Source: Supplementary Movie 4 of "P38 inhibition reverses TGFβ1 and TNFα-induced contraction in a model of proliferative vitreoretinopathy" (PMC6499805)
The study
The authors culture retinal pigment epithelial (RPE) cells from adult human donor eyes and test how the cytokines TGFβ1 and TNFα, alone or together, affect them. Both cytokines have been linked to proliferative vitreoretinopathy, an eye disease involving RPE cells.

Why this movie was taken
It is one of a set comparing untreated cells, cells given either cytokine alone, and cells given both. Here cells received both (10 ng/ml each) in medium with 3% serum. They had been seeded on an uncoated 24-well plate at 100,000 cells per well and left for about 24 h before treatment. Single-panel phase-contrast images, grey scale, with no fluorescent marker. One frame every 30 min after treatment; the total is given as 72 h in the text but 96 h in the movie description, and the file has 150 frames. No clock is visible in the first or last frame. The first frame carries a 300 µm scale bar; the last does not, and its magnification may differ, so do not assume that scale throughout.

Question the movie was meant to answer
How do the shape, arrangement and behaviour of the cells change, if at all, over time with both cytokines present?

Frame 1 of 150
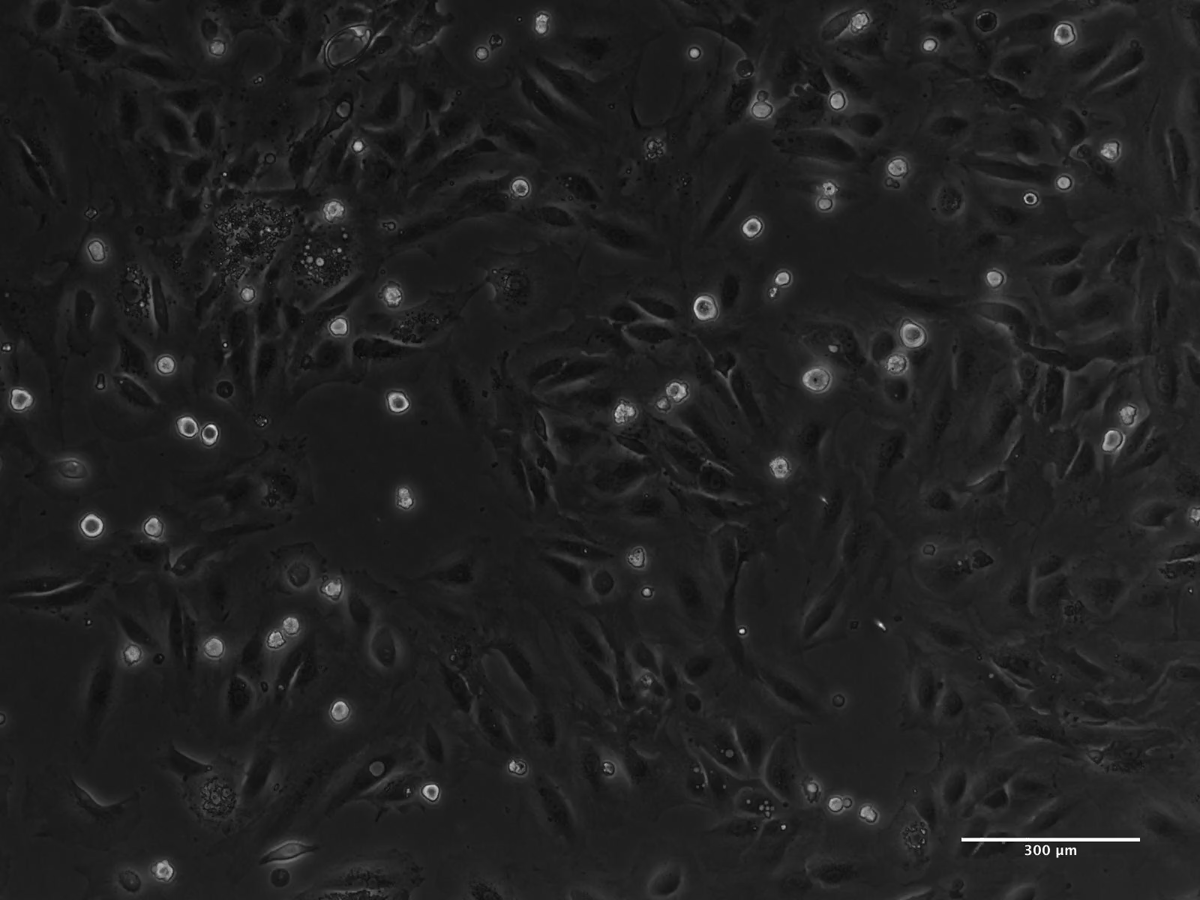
Adult human RPE normally forms a single sheet of polarised, pigmented cells joined by tight and adherens junctions, which supports the photoreceptors and seldom divides. When those contacts are lost, as in dissociation or retinal detachment, RPE cells can flatten, crawl and take on mesenchymal traits, the behaviour implicated in the membranes of proliferative vitreoretinopathy. In other work, TGFβ1, mainly through SMADs, drives matrix and contractile gene expression, while TNFα, largely through NF-κB, promotes inflammatory signalling and can loosen junctions. The experiment asks what the cells do when both pathways are engaged together.

About a day after seeding, and at the start of treatment, these cells have attached and spread but have not rebuilt a cobblestone epithelium. Most are thin, so they give little phase contrast, and many are already spindle-shaped or polygonal, lying in loosely aligned local groups with cell-free gaps between them. That elongation is therefore a baseline, probably reflecting subconfluence and recent plating rather than the cytokines. A few broad cells are packed with granules or vesicles, possibly pigment or ingested debris. Scattered phase-bright round cells are probably mostly unattached or dying, though some could be in mitosis; a single frame cannot separate these.

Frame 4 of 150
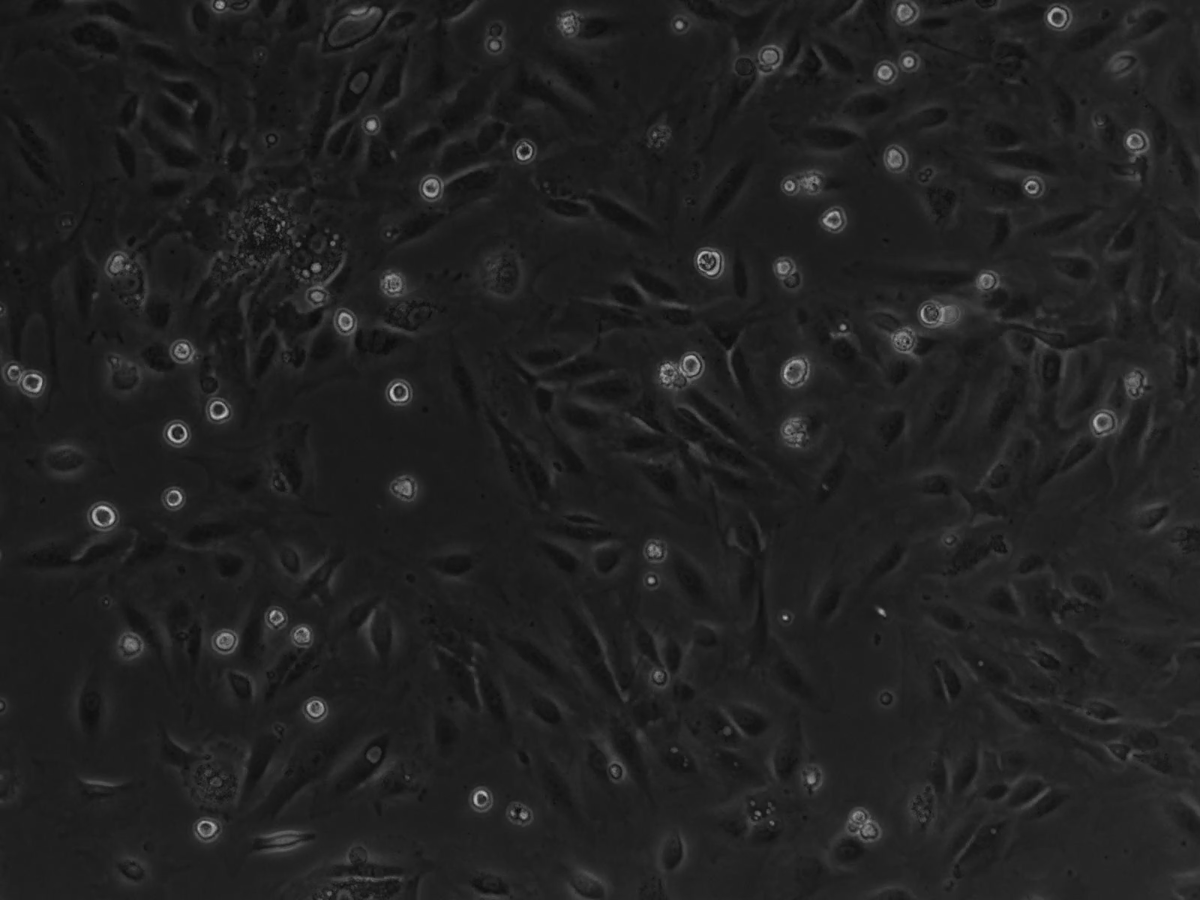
During the first 90 min, the attached RPE cells crawl and reshape slightly but keep the same loose organisation. The central spindle group and the large cell-free gaps persist. In other cells, SMAD and NF-κB signalling starts within an hour, but the proteins that remodel cytoskeleton, junctions and matrix take hours to accumulate, so a lag is expected; signalling itself is invisible here.

The rounded cells are the most active. Many shift relative to the spread cells beneath them, supporting weak attachment, and several stay round or become knobbly without visibly producing paired daughters, which makes mitosis less likely for those. One round cell pushes out a large, smooth lobe that swings to a new direction and then fades and looks less distinct. The lobe is probably a giant bleb, where membrane has peeled from the actin cortex under internal pressure, perhaps in a dying cell. Because round cells were present at the start, the cytokines need not be the cause.

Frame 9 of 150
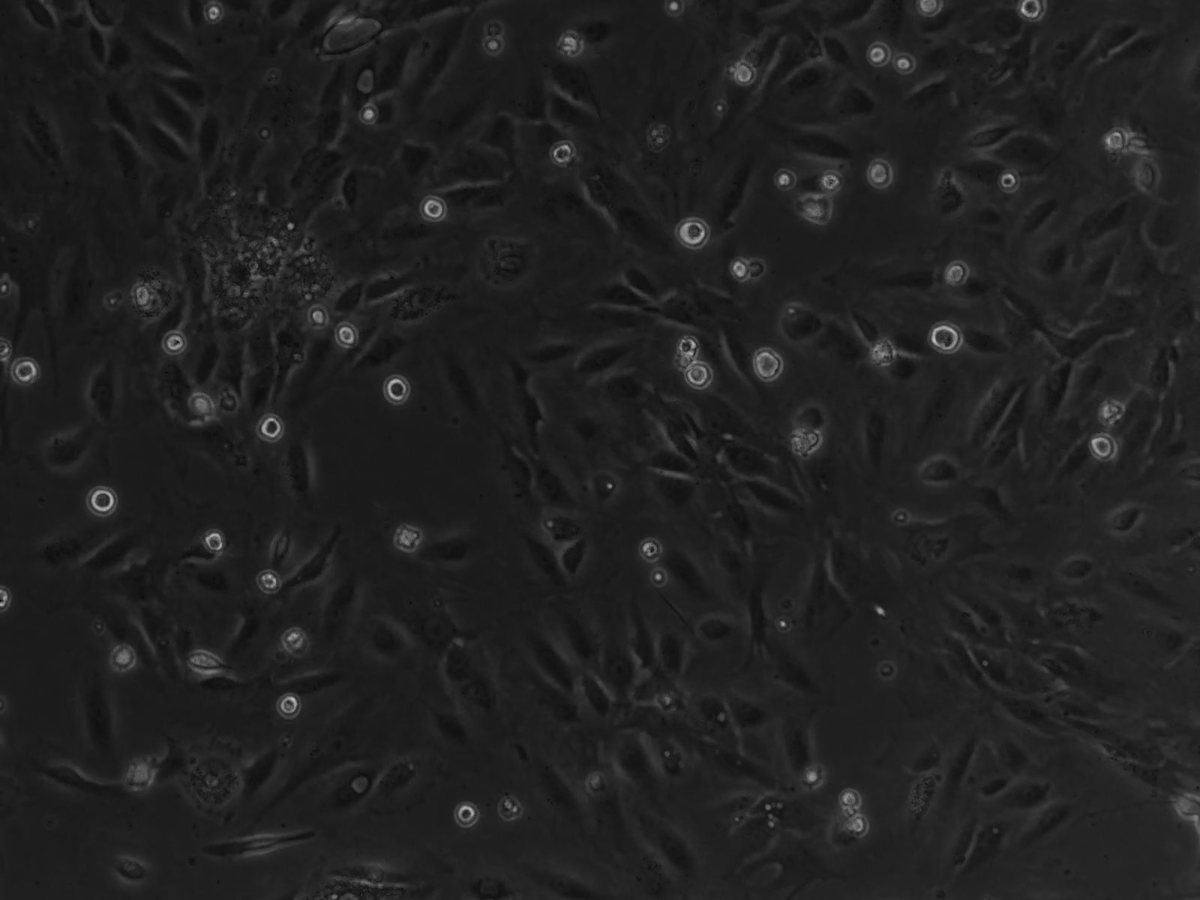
About four hours into treatment, the attached RPE cells are still crawling individually and have not moved into a new collective arrangement. Spindle cells shift and reorient, slightly loosening the formerly parallel central group, while the large gap beside it stays open. This is ordinary motility of subconfluent cells and probably precedes most transcription-dependent remodelling; it cannot yet be credited to either cytokine.

The lobed round cell corrects my earlier reading: within an hour its lobe is drawn in, and the cell then stays smooth, round and bright. That makes death less likely; probably actin rebuilt beneath the bleb membrane and myosin pulled it back. Another round cell, after staying compact, becomes broader and dimmer by the end, suggesting that it is starting to flatten onto the substrate, although swelling before death could look similar. Most other round cells persist without clear division, some still knobbly.

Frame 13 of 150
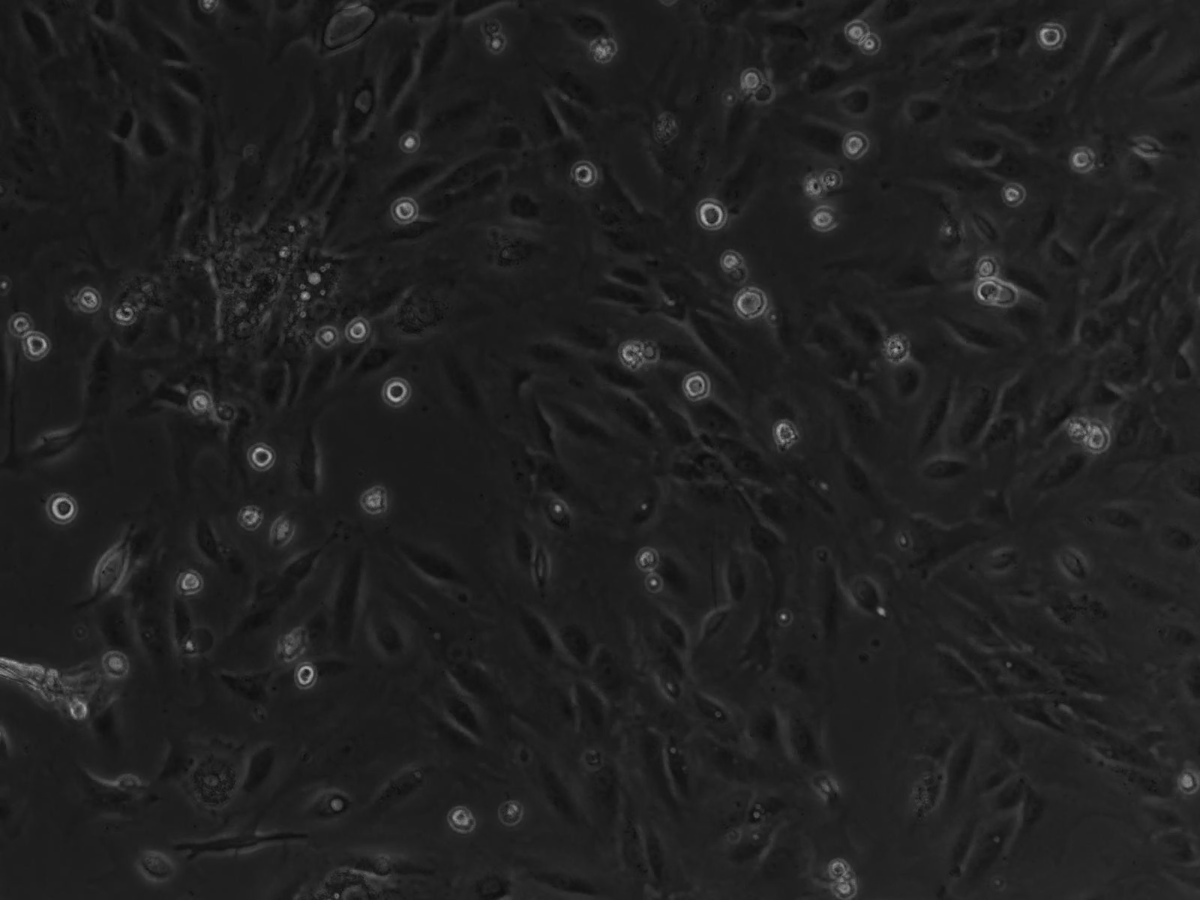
The attached RPE cells are still crawling singly, while some individual cells move between rounded and spread shapes in both directions. Beside the still-open gap, one of two neighbouring flat spindles draws up within a single 30-min step into a broad, bright ovoid, leaving a long dark trailing process, probably a retraction fibre; mitotic rounding or simple loss of grip could both start this way. Nearby, a knobbly round cell does the opposite and lengthens into a granular lens shape, probably as new adhesions let actin spread it, while a narrow spindle thickens into a bright oval, suggesting that its adhesions are loosening. So not all the rounded cells are simply dying. With opposite changes occurring side by side about six hours in, there is no shared cytokine response yet.

A thick, fibrous strand also enters at the field's edge within one 30-min step, then advances and remains beside a round cell. Its speed suggests a drifting fragment of cells and matrix, or a sheet that tore outside the field and recoiled. The monolayer in view has not detached or contracted, so the strand cannot be taken as evidence of cytokine-driven contraction here.

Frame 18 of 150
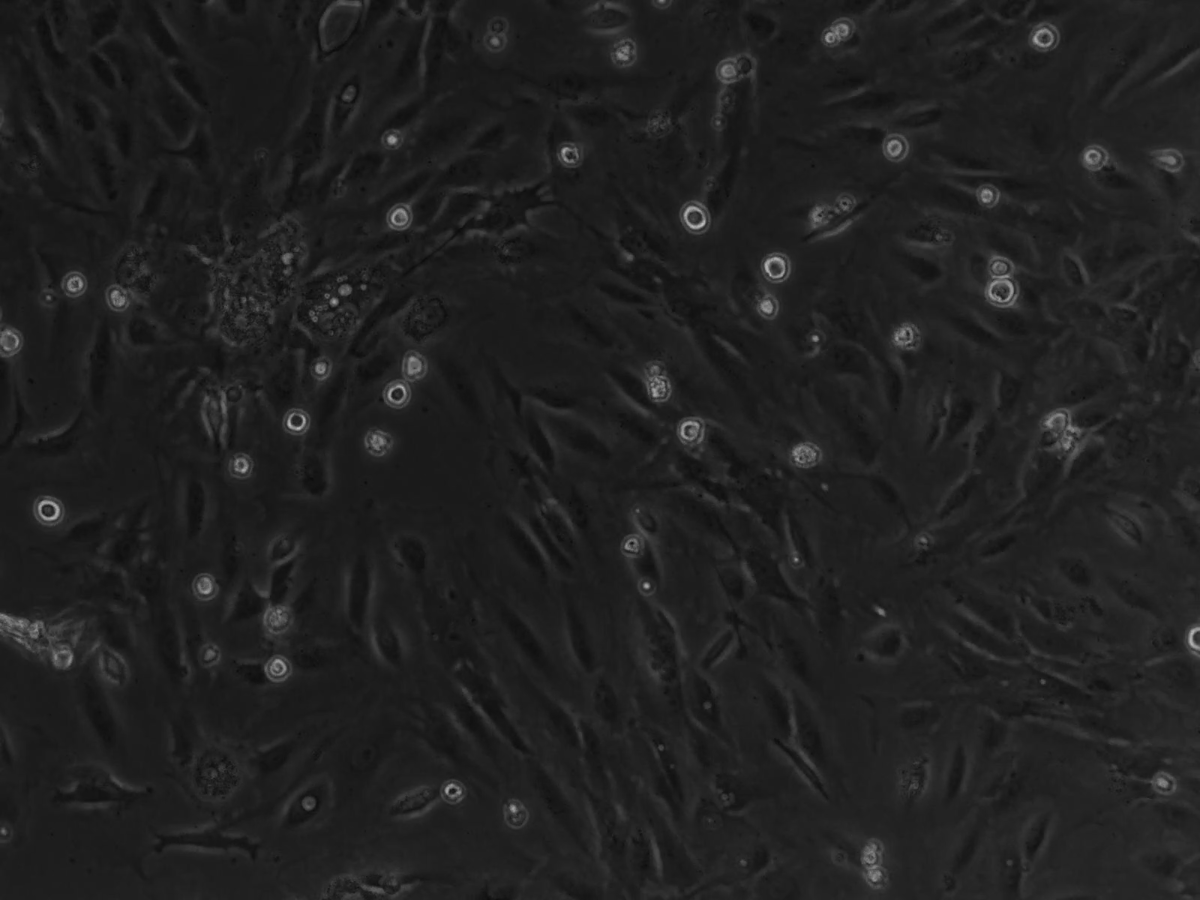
The attached RPE cells are beginning to act more as a group: below the central gap, many spindles look longer and lie more nearly parallel, and darker, overlapping strands of cells appear near the middle. Crawling spindles commonly align by steering along one another, so crowding and contact guidance could explain this. At about 8.5 h, cytokine-induced matrix and contractile proteins could also be starting to contribute, but this movie alone cannot show that. The gap remains open, with no sheet-wide contraction.

At least one cell probably divides. The ovoid cell with the trailing process rounds up by 6.5 h, and 30 min later two small, dark cells sit in its place with a bright border between them, then move apart over the next hour, so its rounding was probably mitotic rather than loss of grip. Chromosomes are not resolved.

The vesicle-packed patch resolves into at least two cells as one draws away, so it was not a single broad cell. The round cell beside the strand flattens into a lens shape, showing that it is viable. The strand stays put, suggesting that it is anchored.

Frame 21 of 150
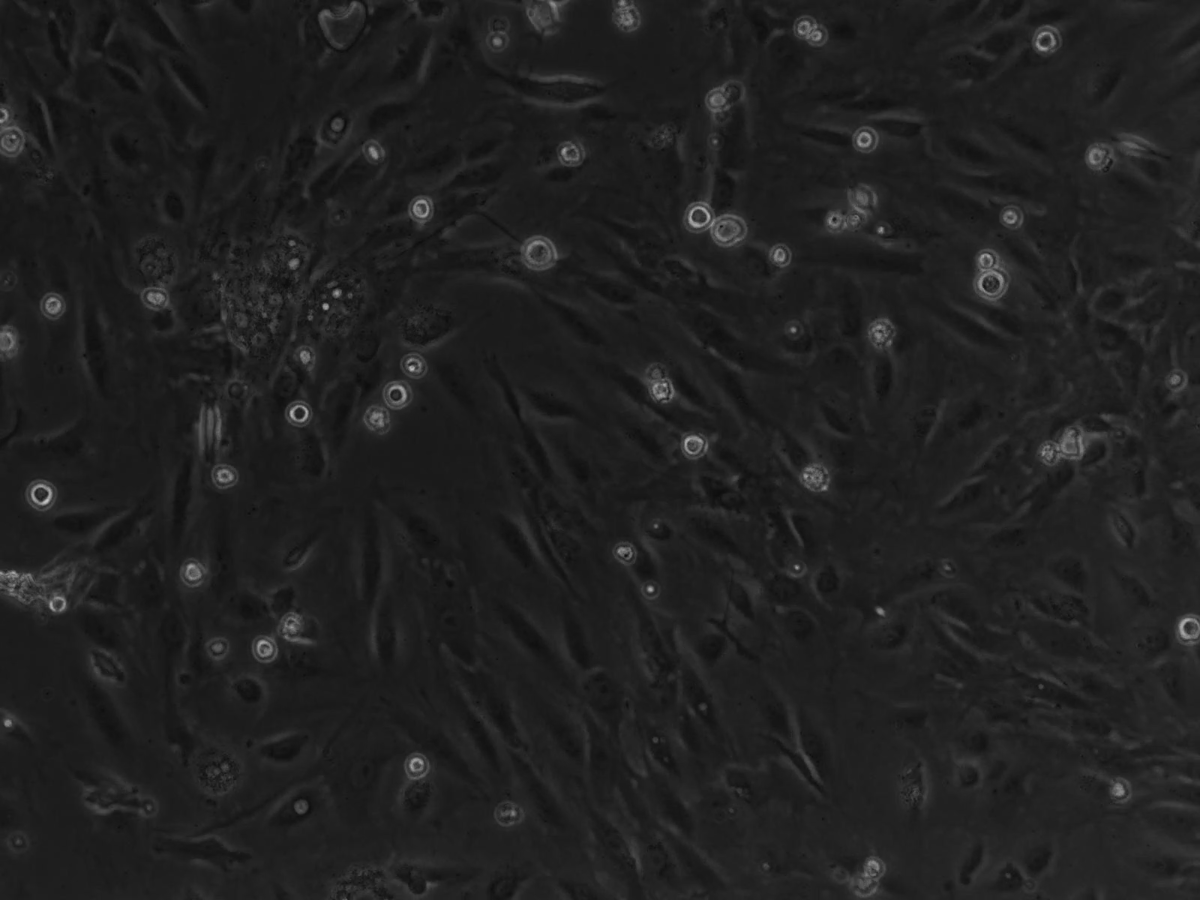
The RPE cells still change shape one by one about 10 h into treatment, and the clearest event is rapid retraction. A dark, branched spread cell above the gap pulls in within about an hour, passing through a bright fan shape to become a round cell, with a fine dark thread still leading away from it. Probably adhesions were released as myosin tension drew the body in, leaving a retraction fibre. This could be detachment or mitotic rounding; no daughters are visible yet. Near the field's edge, another flat cell shrinks into a bright, irregular mass in one 30-min step.

A newly paired set of round cells is not a division: one cell shifted from a previous neighbour to another, consistent with weak attachment.

The dark overlapping strands near the middle have partly dispersed, so that part of the earlier grouping was transient, though spindles below the gap stay aligned. The fibrous strand shifts with its round cell, so it is tethered rather than fixed. The gap remains open, without sheet-wide contraction.

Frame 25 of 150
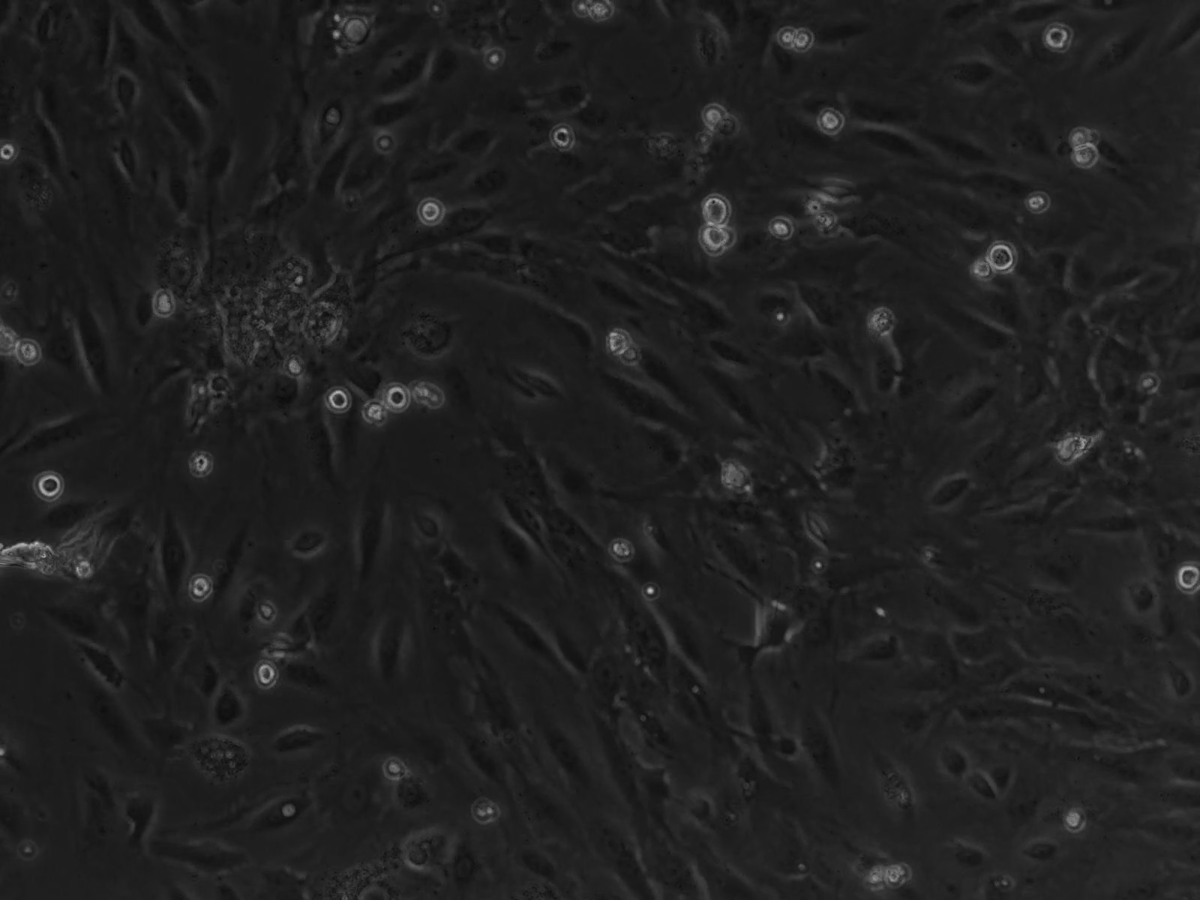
About 12 h into treatment, at least two of these RPE cells are probably dividing. The cell that retracted above the gap stays round for about an hour, becomes a tight doublet, and within the next 30 min gives way to low-contrast, spread cells. That sequence favours mitotic rounding over the detachment I left open, with retraction fibres guiding respreading, although I cannot track two daughters with certainty. Nearby, a spindle pinches at its middle into two bright lobes, then flattens within 30 min; it probably divides while still elongated, without rounding fully. To the other side of the aligned spindles, another branched cell has just drawn into a bright fan shape, resembling the first cell's initial step.

Above the gap, the spindles now form a more continuous, curved band running from the vesicle-packed patch, and the two patch cells come back together. Contact guidance could produce this, with actomyosin tension possibly helping. Beneath the patch, a narrow, parallel-ridged structure collapses within 30 min into a knobbly mass, suggesting local loss of adhesion. The gap remains open, so neither the alignment nor these retractions amounts to sheet-wide contraction.

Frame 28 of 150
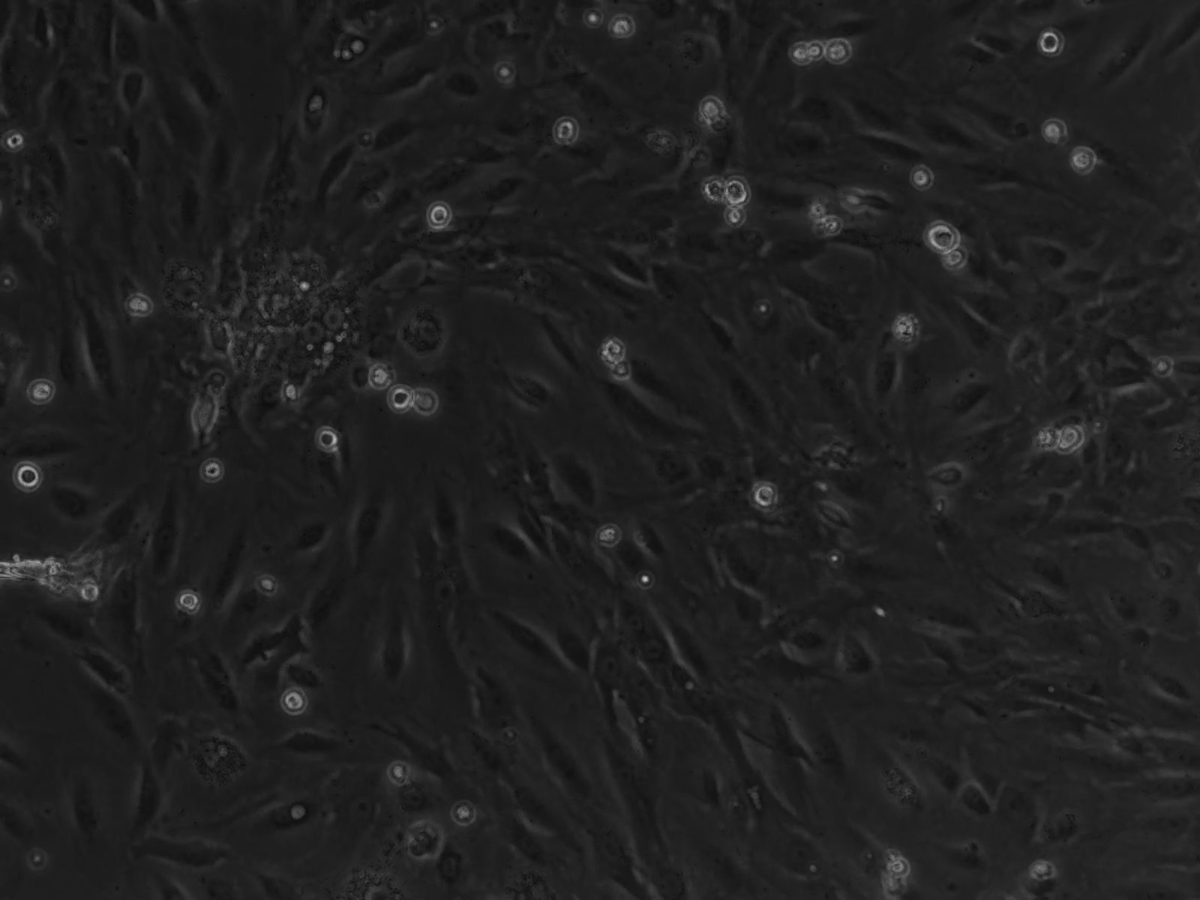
About 13.5 h into treatment, the RPE cells are still switching shape individually while the aligned spindle bands persist. The bright fan-shaped cell I likened to the earlier rounding cell is no longer visible after 30 min and leaves no round cell in its place, so it more likely respread than entered mitosis. The collapsed mass beneath the vesicle-packed patch also draws out again into a narrow spindle, so its loss of adhesion was partial and reversible. Such reversals probably reflect adhesions being rebuilt against actomyosin tension.

Elsewhere, a knobbly cell compacts over an hour into a smooth, bright sphere, and a flat, lens-shaped cell shrinks and gains a bright rim; neither shows daughters. The new cluster of round cells forms when a neighbour drifts onto an existing pair, not by division.

The fibrous strand's fanned end narrows, possibly from local tension or released attachments. The gap stays open, and no sheet-wide contraction follows.

